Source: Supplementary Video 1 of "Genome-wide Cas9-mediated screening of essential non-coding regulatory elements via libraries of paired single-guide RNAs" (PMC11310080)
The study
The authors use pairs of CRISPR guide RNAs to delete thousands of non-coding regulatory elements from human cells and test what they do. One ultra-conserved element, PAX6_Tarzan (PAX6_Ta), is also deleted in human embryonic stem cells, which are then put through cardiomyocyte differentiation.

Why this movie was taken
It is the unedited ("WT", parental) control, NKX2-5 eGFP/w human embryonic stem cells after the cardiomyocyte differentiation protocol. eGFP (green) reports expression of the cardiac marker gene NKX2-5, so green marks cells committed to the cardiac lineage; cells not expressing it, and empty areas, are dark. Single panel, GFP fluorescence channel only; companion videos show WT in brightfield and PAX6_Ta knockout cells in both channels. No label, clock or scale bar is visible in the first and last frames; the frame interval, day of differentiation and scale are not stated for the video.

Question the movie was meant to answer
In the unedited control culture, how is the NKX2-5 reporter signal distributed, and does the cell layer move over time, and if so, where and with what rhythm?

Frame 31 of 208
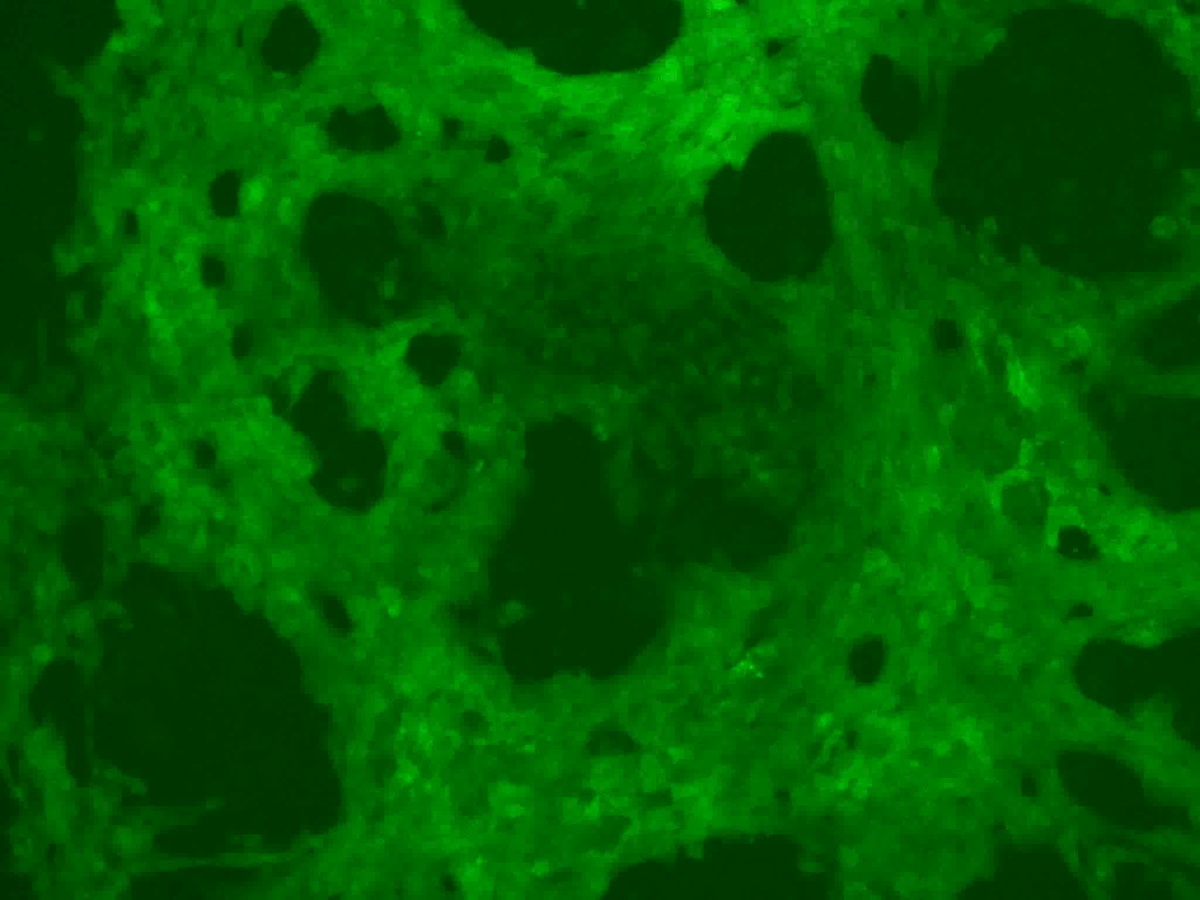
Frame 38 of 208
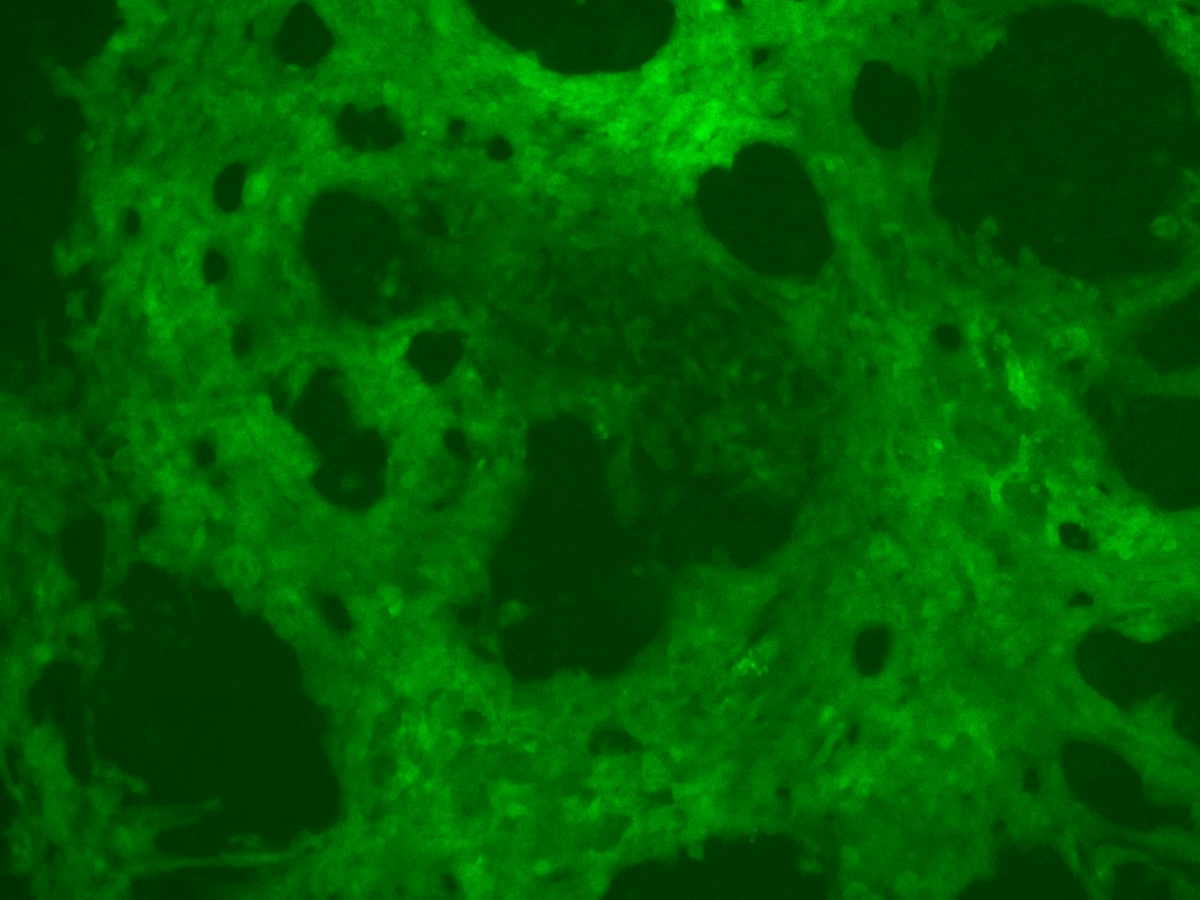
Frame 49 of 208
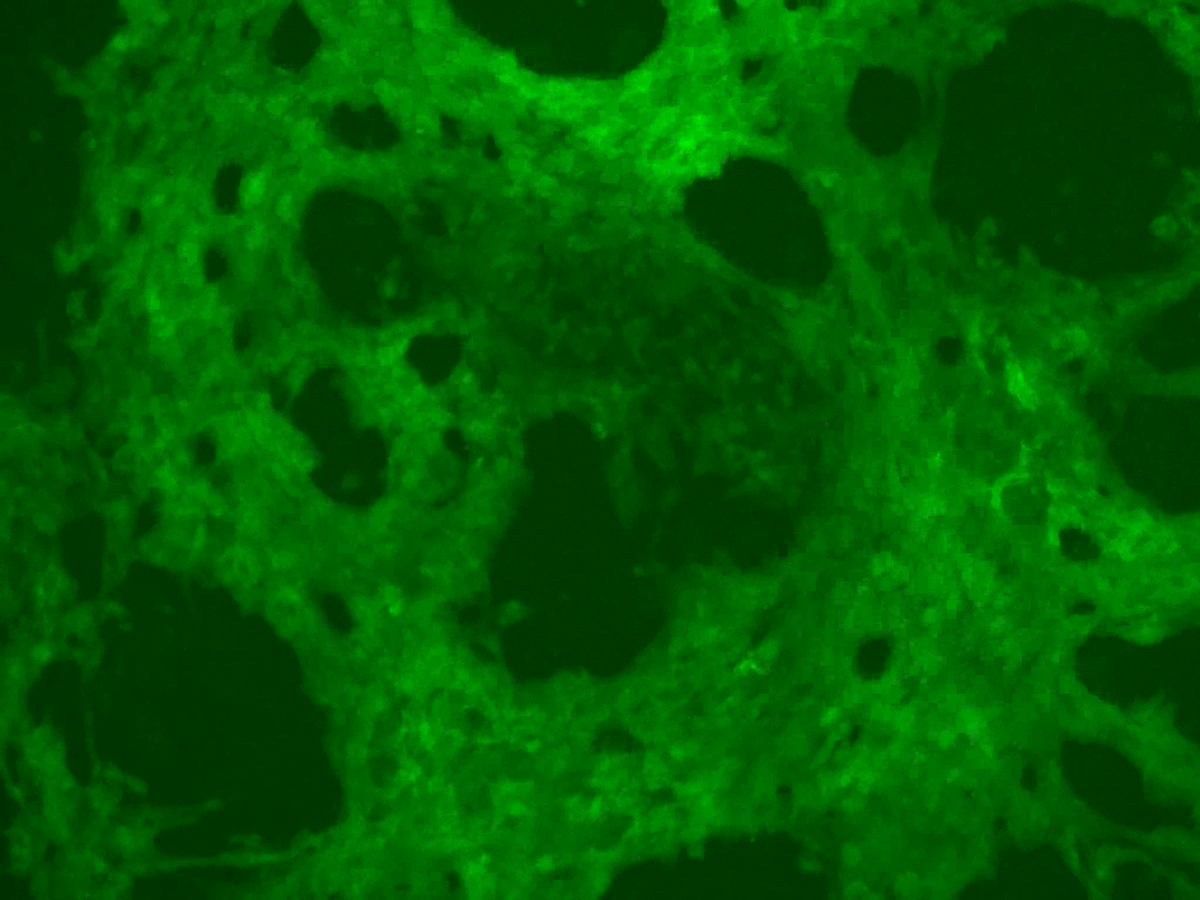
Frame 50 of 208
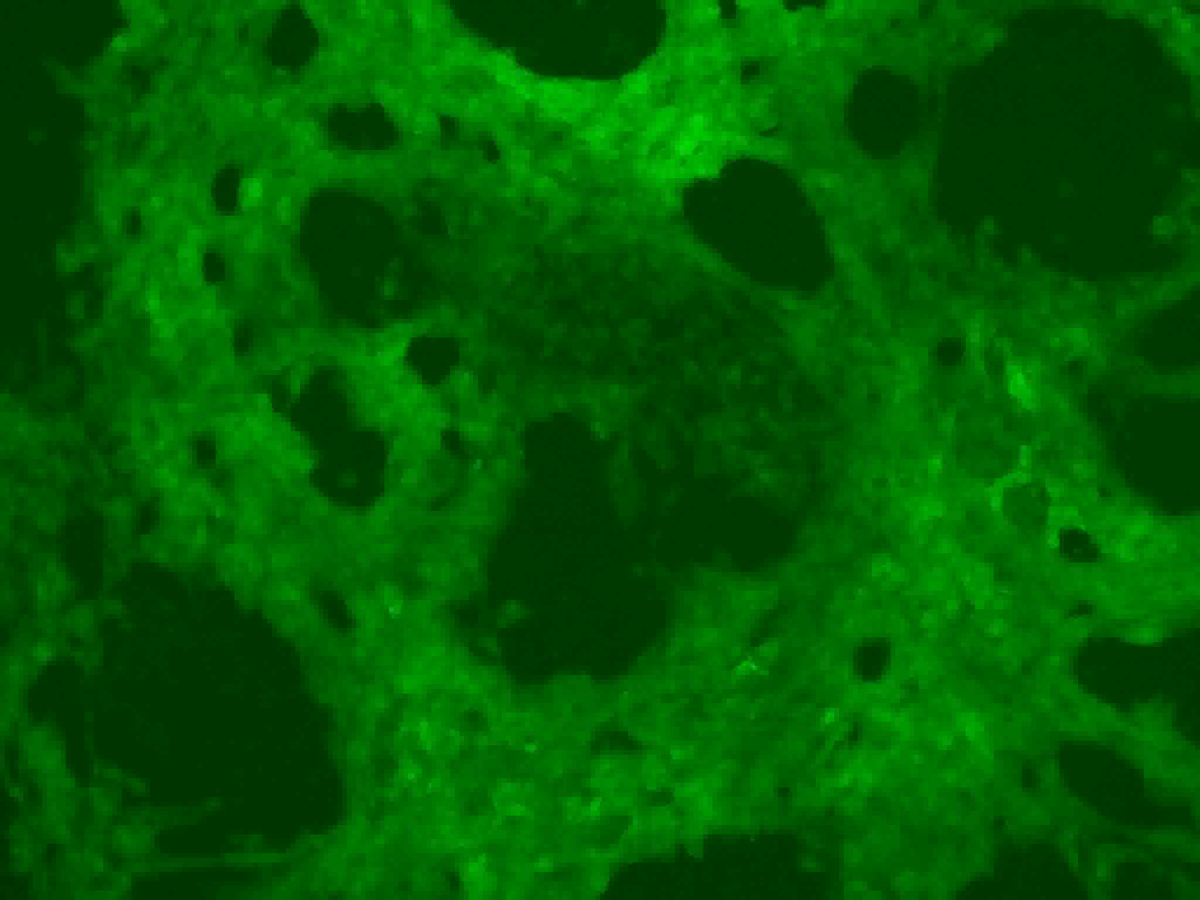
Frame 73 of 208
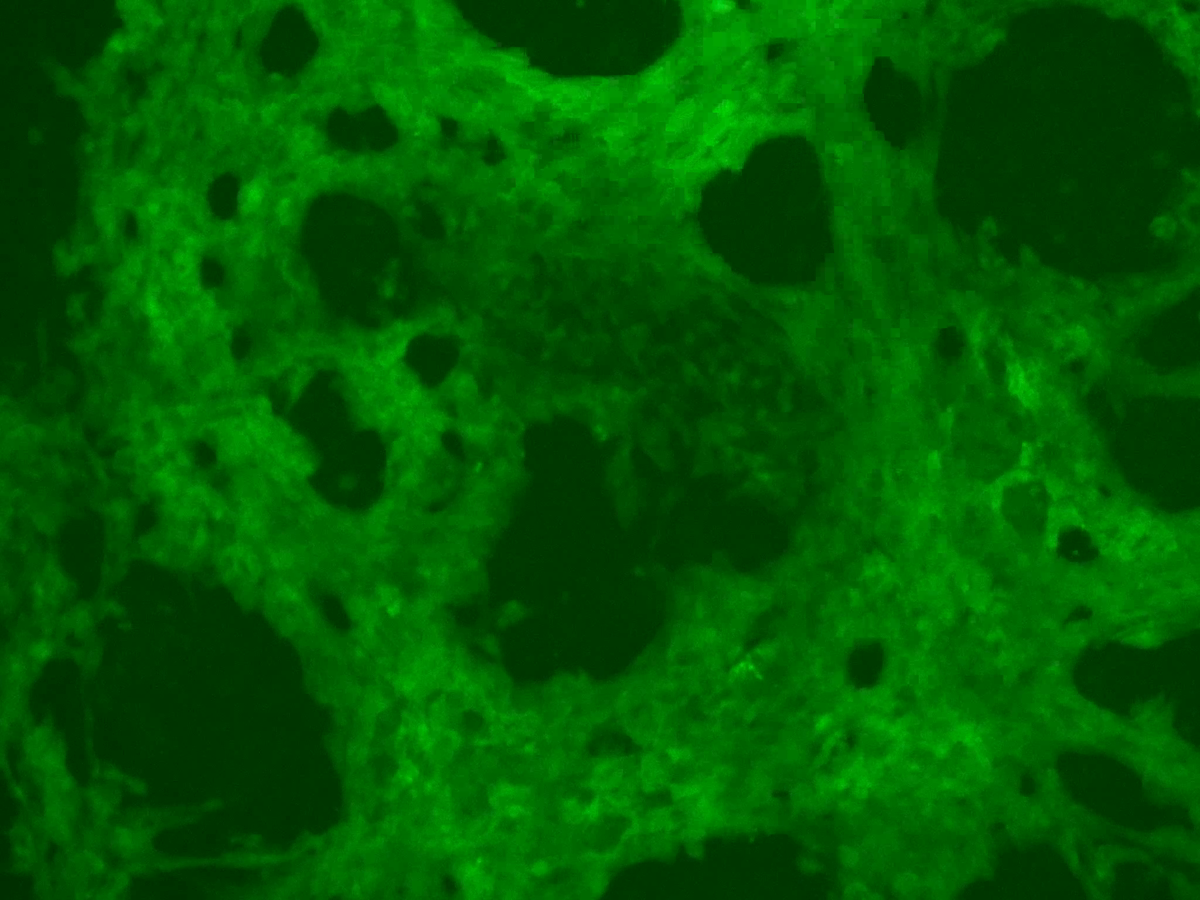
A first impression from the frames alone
The sheet shortens in a fixed sequence, with two sites late by about a fifth of each beat. In every complete cycle the upper-right tissue pulls first (onsets near frames 17, 62, 107, 152). Tissue then converges on the brightest upper area and the right-hand band (near 38, 84, 128, 172), each reaching its smallest area about 7-10 frames after the upper-right tissue. The right-hand band releases slightly last. Such a lag is large for a field this small if conduction were uniform. Slow or detoured conduction, locally slower contraction, or a strong early pull that holds neighbours stretched could each produce it. The last explanation is weak for tissue beyond the band, which shrinks late without much stretching first. Confidence is good for the order and low for the cause.

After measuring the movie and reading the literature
Each beat crawls as a wave across dish
In one dish of human heart cells grown from stem cells, every beat filmed started near one corner and spread around the sheet as a smooth wave lasting about half a beat, so what looked like two late spots are points along a slow wave whose cause was not tested.

What cannot be tested comes first. These movies carry no voltage, calcium, drug, clock or scale, and show one wild-type field. Cause and speed in mm/s are therefore inferred.

The order is real. Dense tracking gives a 45-frame beat. In 4 of 4 cycles fastest area loss passes from upper right (24, 70, 115, 160) to the bright upper tissue (+3), the strand (about +7) and the band (+13 to +17); in the 3 cycles free of a compression step, the lower right and left side follow at +20 to +22. Un-smoothed landmarks agree from strand to lower right, but the landmark pair in the upper right did not show the early site.

The form differs from the description. There are not two late sites. The half of the tissue that can be timed shows a smooth gradient leaving one corner in two arms, at about 30 px per frame, so the front needs about half a beat to cross. The bright patch lags by about 5 frames at its minimum and the band by 13-18, not 7-10. The front slows near the bottom.

The brightfield movie of the same field ranks shared pixels the same way (Spearman 0.95), with delays scaled by 1.54, the ratio of periods. One region, the far right, disagrees: about 0.24 of a cycle late in GFP and 0.5 in brightfield. The knockout movies move too little to test.

Neighbours are stretched ahead of the front, but delay depends weakly on pre-stretch (0.29), and tissue with almost none still spans 0-22 frames. Recoil is thus unlikely to be the main cause. Against a pure conduction reading, late tissue shortens more slowly, and late relengthening cannot be separated from the next beat's stretch. Propagating activation from a focus near or beyond the upper-right corner remains the best account, about 0.75. Stretch-triggered spread stays open, about 0.2.

The paper uses these movies for regular against irregular beating; Fig. 6 and Supp. Fig. 9 show stills and regional rhythm. Focal, stable waves are known in hESC-cardiomyocyte sheets, at about 35 mm/s on day 18, and motion order need not follow electrical order. With a borrowed scale and an assumed beat of a few seconds this front runs at around 1 mm/s or less; only that slowness is left as possibly new. Calcium imaging at a known frame rate, with and without a myosin inhibitor, would decide.

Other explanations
1. Early pull holds neighbours stretched and they recoil late (about 0.12 as main cause). For: area ahead of the front grows up to about 18% left of the bright patch and 8-11% in the band; delay correlates positively with pre-stretch (Spearman 0.29). Against: that correlation is weak; 7,518 pixels with under 1.5% pre-stretch still span delays of 0-22 frames; the strand lags about 7 frames in GFP and shortens 8-9% below baseline.
2. Slower local contraction with simultaneous onset (about 0.05 alone). For: longer time to minimum in late tissue. Against: the area maximum just before shortening is graded too in most tissue, though not in the far right.
3. Stretch-triggered propagation (about 0.2). For: stretch ahead of the front and low speed. In GFP the far-right tissue has no stretch just before shortening, but in brightfield it does rise first, so this evidence is divided. Not excluded.
4. Re-entry (about 0.05). Against: two arms leave one corner, with a silent interval in timed pixels. A loop outside the field is not excluded.
5. Artefact, drift or aliasing (below 0.03). Against: same order as a fraction of the cycle in two recordings with 45 and 69 frames per beat.

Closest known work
Nearest: PMC5339708 (opened): hESC-cardiomyocyte monolayers on electrode arrays, circular waves from a stable focus, about 35 mm/s at day 18 rising to 120 mm/s at day 28. Same: focal source, stable map, immature conduction. Differs: electrical, older cells, and some 30-100 times faster than my inferred speed. What is left as new is only the low speed of the contraction front, on a borrowed scale and clock, in one field.
PMC7511828 (opened): hiPSC-CM sheets, field potential plus motion vectors; contraction starts at multiple sites and does not follow the electrical order; passive stretch suggested. This warns against reading conduction from motion alone.
PMC9299844 (opened): multiphasic contraction on rigid substrates despite identical action potentials; the same warning; no slow wave in the passages read.
PMC4585316 (opened): stem-cell cardiomyocyte strands at 5.5 cm/s, attributed to weak coupling and excitability.
PMC5059139 (opened): propagating calcium transients in mouse crescent and ESC cultures; no speed in the passages read.
PMC7031392 (opened): circulating waves in hiPSC-CM rings; re-entrant.

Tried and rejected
Looped clip: rejected. Two discrete late sites: rejected, the delay is graded. Pre-stretch as main cause: weak correlation, not zero (0.29). Upper-right landmark pair: failed to show the early site. Knockout contrast: motion under 1 px, no claim. Frame rate: no movie container on disk. Far-right region: GFP and brightfield disagree, so it is no longer used as evidence against stretch triggering. Relengthening in late pixels: ambiguous with the next beat's stretch, dropped as proof.

